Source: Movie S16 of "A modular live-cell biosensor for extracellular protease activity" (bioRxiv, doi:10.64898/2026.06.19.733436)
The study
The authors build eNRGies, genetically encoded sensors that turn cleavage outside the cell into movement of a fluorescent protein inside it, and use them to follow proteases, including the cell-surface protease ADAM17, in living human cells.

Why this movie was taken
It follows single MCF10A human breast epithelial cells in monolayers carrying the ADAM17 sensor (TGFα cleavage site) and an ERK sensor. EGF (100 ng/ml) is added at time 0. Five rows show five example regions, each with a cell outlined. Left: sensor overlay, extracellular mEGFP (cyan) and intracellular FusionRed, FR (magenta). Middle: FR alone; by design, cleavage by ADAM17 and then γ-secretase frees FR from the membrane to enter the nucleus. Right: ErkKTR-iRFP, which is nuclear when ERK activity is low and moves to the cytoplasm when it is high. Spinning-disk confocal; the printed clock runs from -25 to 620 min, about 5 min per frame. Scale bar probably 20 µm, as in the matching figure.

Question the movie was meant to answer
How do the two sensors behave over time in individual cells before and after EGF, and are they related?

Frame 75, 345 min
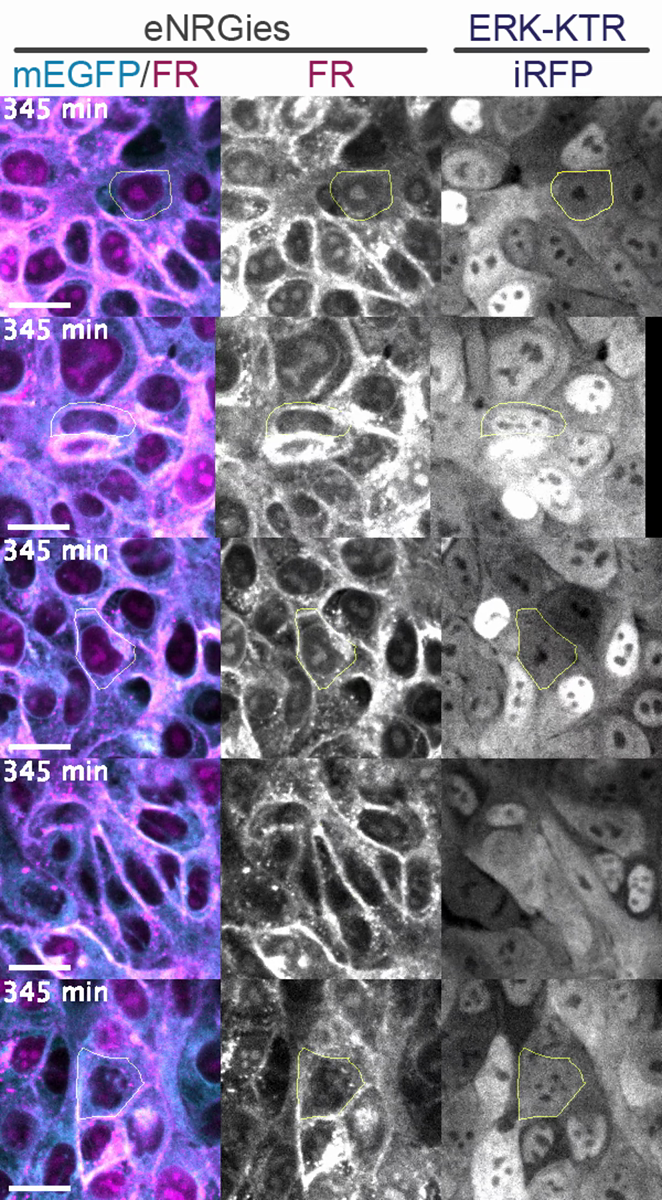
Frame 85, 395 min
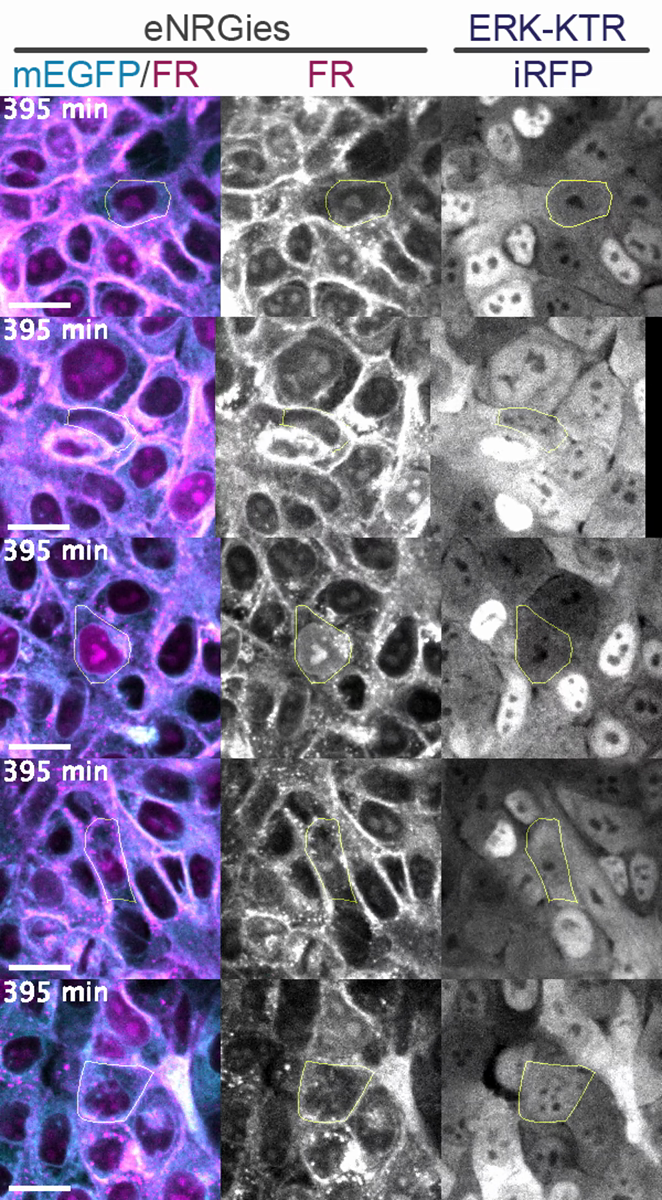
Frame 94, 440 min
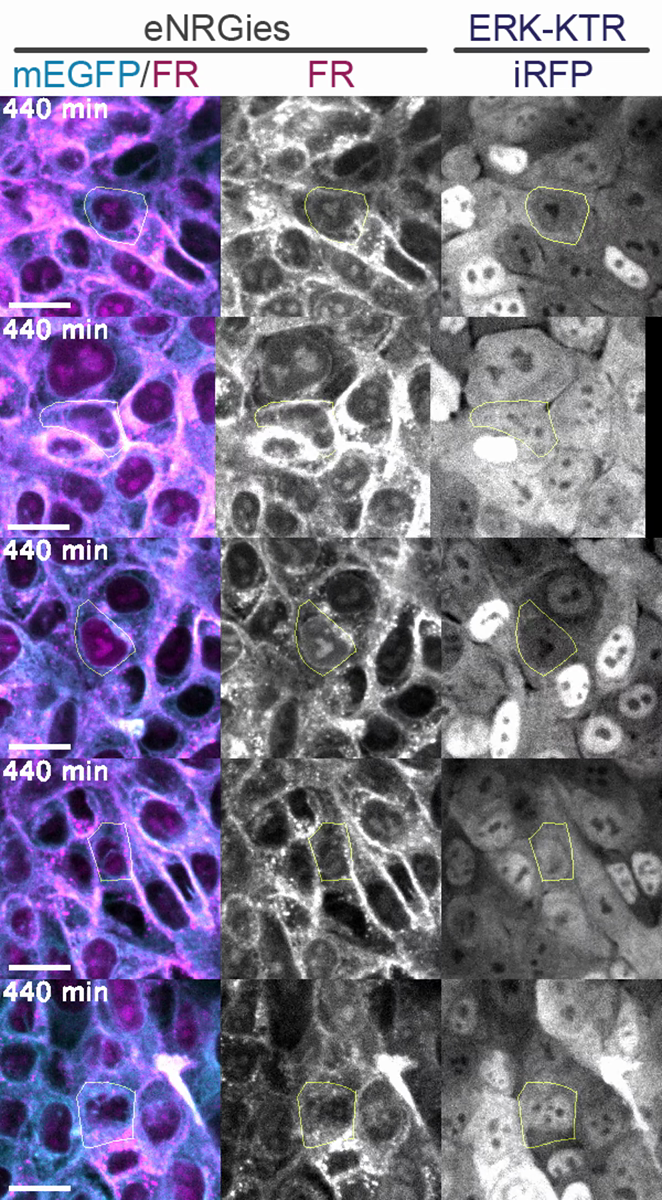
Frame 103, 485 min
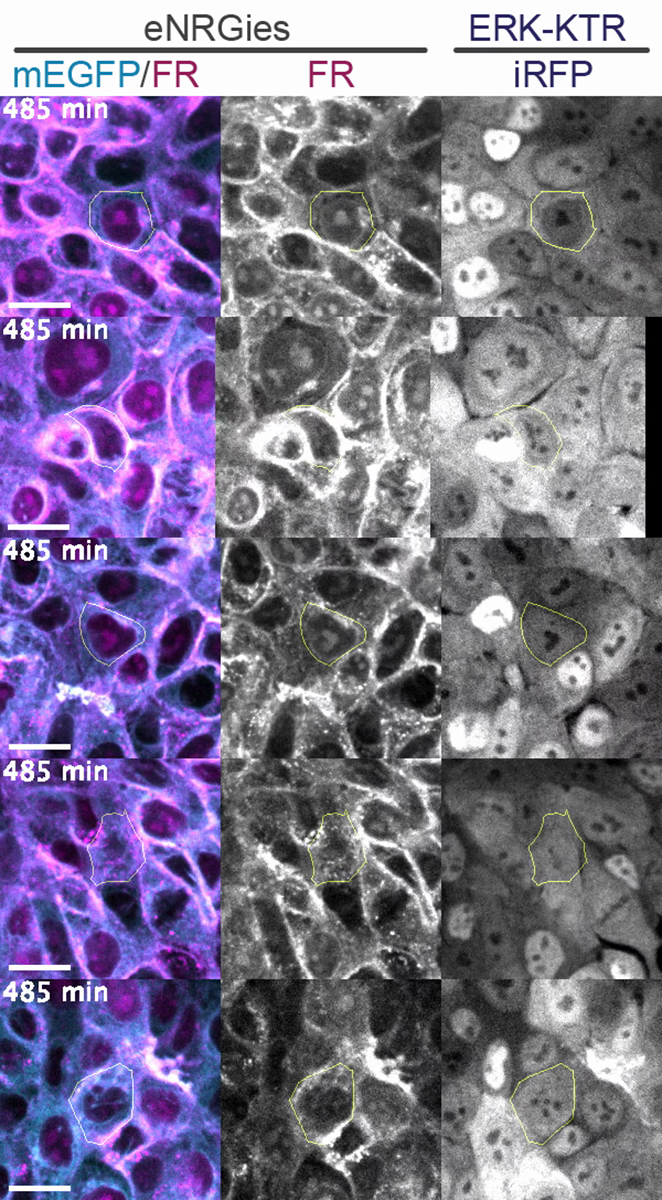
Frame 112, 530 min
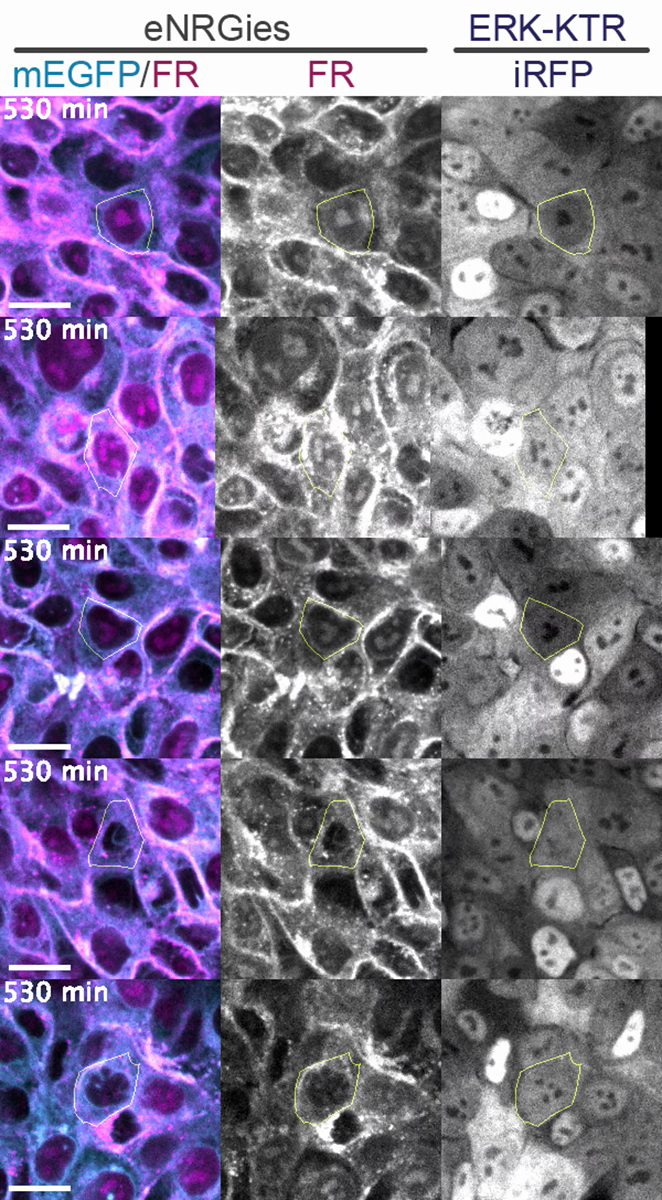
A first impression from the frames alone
Entosis-like arrangement with a crescent nucleus, then degeneration and release of the crescent. Seen: from about 340-360 min the outlined nucleus curves around a compact cell with its own sensor-lined ring, and a second border seems to enclose both. The compact cell's KTR-filled nucleus becomes patchy from about 455 min, its ring is lost by about 520 min and FR-bright granules fill it. The outlined nucleus becomes oval by then. Established: crescent host nuclei mark entosis (PMC5624876). Inference: engulfment fits, but tight wrapping in one plane also fits. If real, a host cell's ERK and protease activity can be followed through engulfment.

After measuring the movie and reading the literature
A cell half-wraps a neighbour, then lets go
In one pair of cells in a crowded breast-cell sheet, one cell and its nucleus bend around a smaller neighbour for about two hours and then straighten, while the neighbour moves free, rounds up and fills with granules; a cup-like shape is seen, but swallowing is not shown.

What cannot be settled comes first. Whether the compact cell was ever enclosed was not tested: the movie has one optical plane and no membrane, LC3 or lysosome marker. The case is one pair in one of five rows, with no clear repeat in sampled frames of two other movies.

What is seen is this. Two MCF10A cells lie side by side from the first frame. One is outlined; the other is compact, with a KTR-bright nucleus (low ERK, by sensor design) and its own bright ring. At about 355-475 min the outlined nucleus bends over the compact cell, in both sensor colours and in frames 86-89, which carry no drawn outline. It then straightens: solidity rises from 0.81-0.89 (frames 72-100) to 0.94-0.97 (frames 105-126). At its most bent it matches only 4% of 187 other dark objects, though the nucleus below is also bean-shaped and the clearest frames failed to segment.

A second border runs over the top, right and part of the lower side, but cannot be traced on the left. My measurements do not strengthen this. The border score is no higher than in ordinary neighbours, and contact share is 70% in FR but 31-48% in mEGFP at frames 86-95. An open cup is the most the images support.

The ending differs from the first report. KTR turns patchy at 450-460 min and FR-rich granules build up, with displayed FR/mEGFP at 2.68 by frame 130; it was 1.87 at frame 88, before the patchiness, so the rise is clear only late. The ring blurs, but a full round border returns, KTR stays bright, and the cell ends outside the wrapping cell and not shrunken. Granule identity and cell health are untested.

Adherent entosis with crescent nuclei and vacuoles is published, with enclosure proven by electron microscopy, and reversible entrapment is published for another cell pair. The source paper's text, Fig. 7, Fig. S10 and Fig. S11 report sensor behaviour, not this.

I favour a reversible partial wrap from crowding (60%) over entosis with escape (18%), overlap in depth (15%) and entotic death (7%). Depth sections at 405-440 min would decide: a closed wrapping-cell membrane establishes engulfment, an open side refutes it.

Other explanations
(1) True entosis then escape (about 18%). For: crescent nucleus, double border and later vacuoles fit published adherent stages; exit of an inner cell is published in another system. Against: no closed border shown, no visible vacuolar space. The needed tests (z-stack, host-membrane label, LC3, ROCK inhibition) cannot be run here.
(2) Stacking in z or focus change (about 15%). For: concentric-looking borders occur elsewhere in row two, one being a cell that enters mitosis at frames 44-50, and other nuclei are bean-shaped. Against: bending and straightening run smoothly over many frames as the compact cell moves.
(3) Entosis with death and digestion (about 7%). For: vacuoles, patchy KTR and an off-centre nucleus. Against: published stages shrink inside the host; this cell ends outside, round, with KTR retained.
(4) Binucleate cell or perinuclear ring: rejected. The cells begin apart and the two nuclei keep different KTR levels.
(5) Drawn-outline artefact: rejected by frames 86-89.

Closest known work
Nearest: PMC5624876 (passages opened), entosis in adherent A431 and MCF7. Same: crescent outer nucleus, outer-cell protrusion around the invading cell, later vacuoles, release mentioned in some cases. Differs: enclosure proven by electron microscopy, inner cell shrinks, tumour lines.
PMC8885815 (opened): MDA-MB-231 cells transiently trapped in RPE1 cells. Same: reversible over hours. Differs: two cell types, entrapment with gene transfer.
PMC5505699 (passages opened): mitotic entosis, with partial and complete structures in taxol-treated MCF7. Differs: inner cell mitotic; I saw no mitotic figure here.
PMC12524069 (passages opened): MEK inhibitors lower entosis in BxPC3, not selectively in MCF7. Differs: counts, no ERK reporter.
PMC7822940 (abstract only): vacuolar pH and inner-cell death.
Left as new: only that one MCF10A pair carries ERK and ADAM17 sensors through a wrap-like event. One search for ERK reporters in cell-in-cell pairs found none, which is weak evidence.

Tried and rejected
Threshold tracking of the compact KTR blob failed on saturated display. The polar second-border score did not separate wrapped from ordinary cells. Watershed contact share differed between channels. Nuclear shape was compared with 187 other objects: unusual but not unique, and the best frames failed to segment. An earlier variable-threshold nuclear trace is superseded by it. Concentric neighbours in row two were not accepted as repeats: one is approaching mitosis, one looks like perinuclear membrane. No claim is made on ERK or ADAM17 activity during the wrap.

